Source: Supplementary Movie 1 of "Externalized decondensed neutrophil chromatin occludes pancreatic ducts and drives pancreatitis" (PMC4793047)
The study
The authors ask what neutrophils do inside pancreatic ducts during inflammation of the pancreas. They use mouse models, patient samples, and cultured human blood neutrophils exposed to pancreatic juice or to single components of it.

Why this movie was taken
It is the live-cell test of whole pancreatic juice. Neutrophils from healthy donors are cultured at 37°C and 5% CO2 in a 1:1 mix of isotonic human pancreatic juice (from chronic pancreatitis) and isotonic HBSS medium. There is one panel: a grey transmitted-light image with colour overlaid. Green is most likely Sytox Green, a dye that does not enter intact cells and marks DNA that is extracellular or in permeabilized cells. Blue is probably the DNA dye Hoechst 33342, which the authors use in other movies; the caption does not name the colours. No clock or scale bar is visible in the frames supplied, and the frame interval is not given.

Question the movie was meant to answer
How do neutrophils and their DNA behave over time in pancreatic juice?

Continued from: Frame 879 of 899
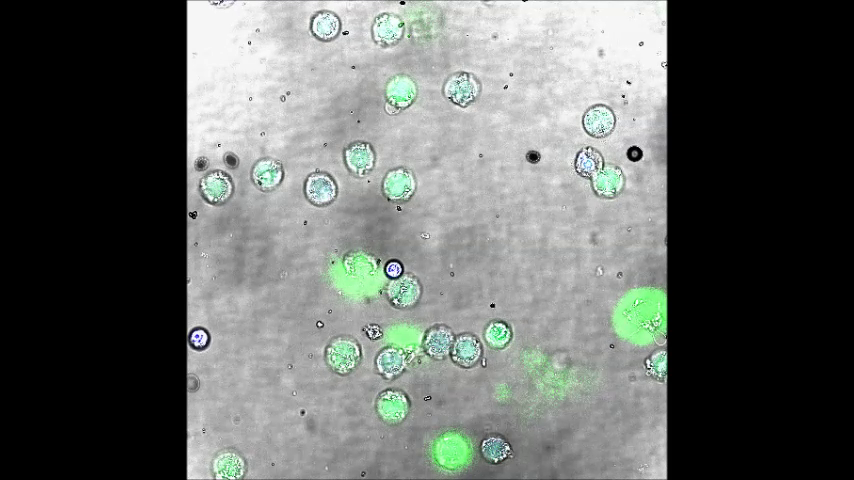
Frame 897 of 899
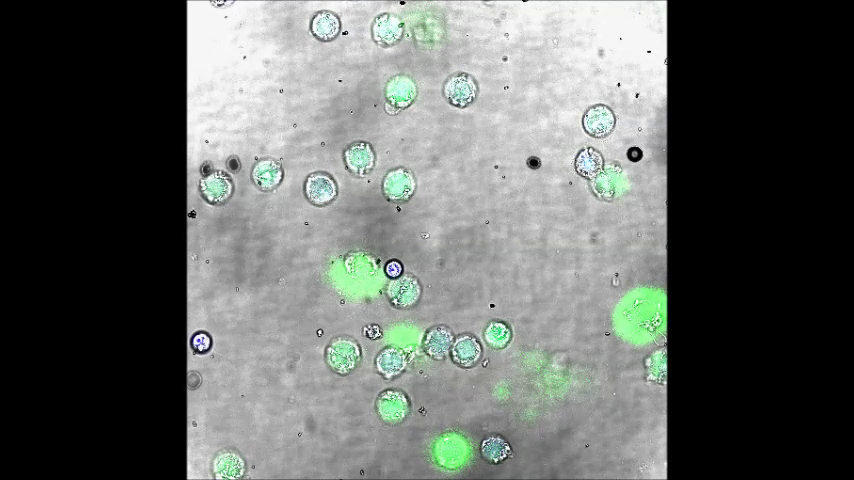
Two more leaky neutrophils now rupture within a few images of each other. The lower member of the right-hand pair completes the path from leakage through chromatin loosening to DNA release. It admitted Sytox Green long ago and later lost its compact nuclear ball, yet held its DNA inside until now. Early in this interval, DNA bursts through the side facing away from its partner, then spreads only slightly. The signal left inside becomes paler and the outline on the exit side is lost, while the opposite margin persists. Shortly afterwards, the bleb-fringed leaky cell at the far right edge suddenly opens and flattens and its DNA fills out to the broken margin, probably another release, though only part of it is in view. Both support swollen chromatin pushing out through a weakened membrane; juice proteases may have weakened it, but that is a guess.

The touching partner was already leaking slowly, and its Sytox Green signal does not jump when its neighbour bursts, so the release has no visible effect on it. Other long-leaky cells, including the corner one, still keep their DNA, so loosening does not set a fixed time for expulsion. The older local clouds barely change, and both small, smooth neutrophils remain without clear Sytox Green entry. The new clouds are cohesive and NET-like, but lytic spillage remains possible.

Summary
Neutrophils depend on a contractile actin cortex, a sealed membrane and tightly packed chromatin, and in pancreatic juice these fail in stages. No frame interval is given, so times are frame numbers; each image is held for about four frames. At frame 1 about twenty cells are intact, with lobed nuclei and no clear Sytox Green signal. Through frame 95 they bleb, retract and round up but crawl little; most probably still have ATP, but one has already lost its shape. By frame 179 the first attached cells admit Sytox Green, and leakage then spreads cell by cell. Near frame 309 one cell that had not leaked bursts and its DNA disperses. By frame 617 compact nuclear balls in already leaky cells have swollen to fill much of the cell. Between about 615 and 709 chromatin emerges from three cells; between 879 and 897 it emerges from a fourth and probably a fifth. It usually comes out on one side, probably through a tear, and stays as a cohesive cloud. By the end every cell present at frame 1 is leaky, but few have visibly expelled DNA. Juice proteases, ions or bicarbonate are candidate causes; the movie cannot separate them.

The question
The movie answers this partly. In juice, neutrophils first bleb and round up (by frame 95), then become permeable asynchronously (from about 120 to after 767), mostly loosen their chromatin, and in a minority expel it as local clouds (from about 615). The evidence for DNA leaving cells is good. Whether the clouds are true NETs is unresolved: no Sytox Green-positive strands resolve (the one long thread seen is unlabelled), no histone or elastase label is present, and lysis could look similar. In the paper's bicarbonate movies DNA also leaves cells as rounded or lobed clouds, which shows that bicarbonate can produce this form but not that it acts here. The bright body and drifting clouds arrived already Sytox Green-positive, so they do not show release. I saw no lasting aggregation or trapping of neighbours. Without a medium-only control, juice cannot be firmly separated from culture or imaging stress; untreated neutrophils died spontaneously after three hours of imaging in another study (PMC5423591).

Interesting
1. The order of failure differs between cells. In the lower member of the right-hand pair, dye enters by about frame 137 but the nuclear ball swells only near 541–595. In the bottom multi-bulged cell, nuclear signal halves by 121, tens of frames before dye entry. One cell bursts with no earlier leak. In stimulated NET formation chromatin swells to the membrane, which then ruptures (PMC6138659); the late local releases here fit that last step, with an added early leak. Confidence is moderate, since both dyes bind DNA and focus varies. Test with a cytosolic leakage dye, tagged histone, and protease or PAD4 inhibitors.

2. The small, smooth neutrophil in the lower central group settles near frame 81 and shows no clear Sytox Green entry to the end, while other cells that settled at about the same time leak or burst. It may be less activated, less adherent or a different subset. Confidence is high that it keeps its barrier, low for the cause; the left-hand survivor arrived late, so its exposure is unknown. Test by sorting cells by maturity or adhesion before exposure.

3. DNA can disappear after release. The burst cell leaves only a faint Sytox Green haze, nearly gone from its remnant by frame 403, and the drifting cloud loses about half its signal between 561 and 897 while the bright body keeps its size, which argues against bleaching. Juice nucleases could be digesting DNA, but dispersal or defocus could explain both. Confidence is low. Test with nuclease inhibition, focus stacks and DNA-size assays.

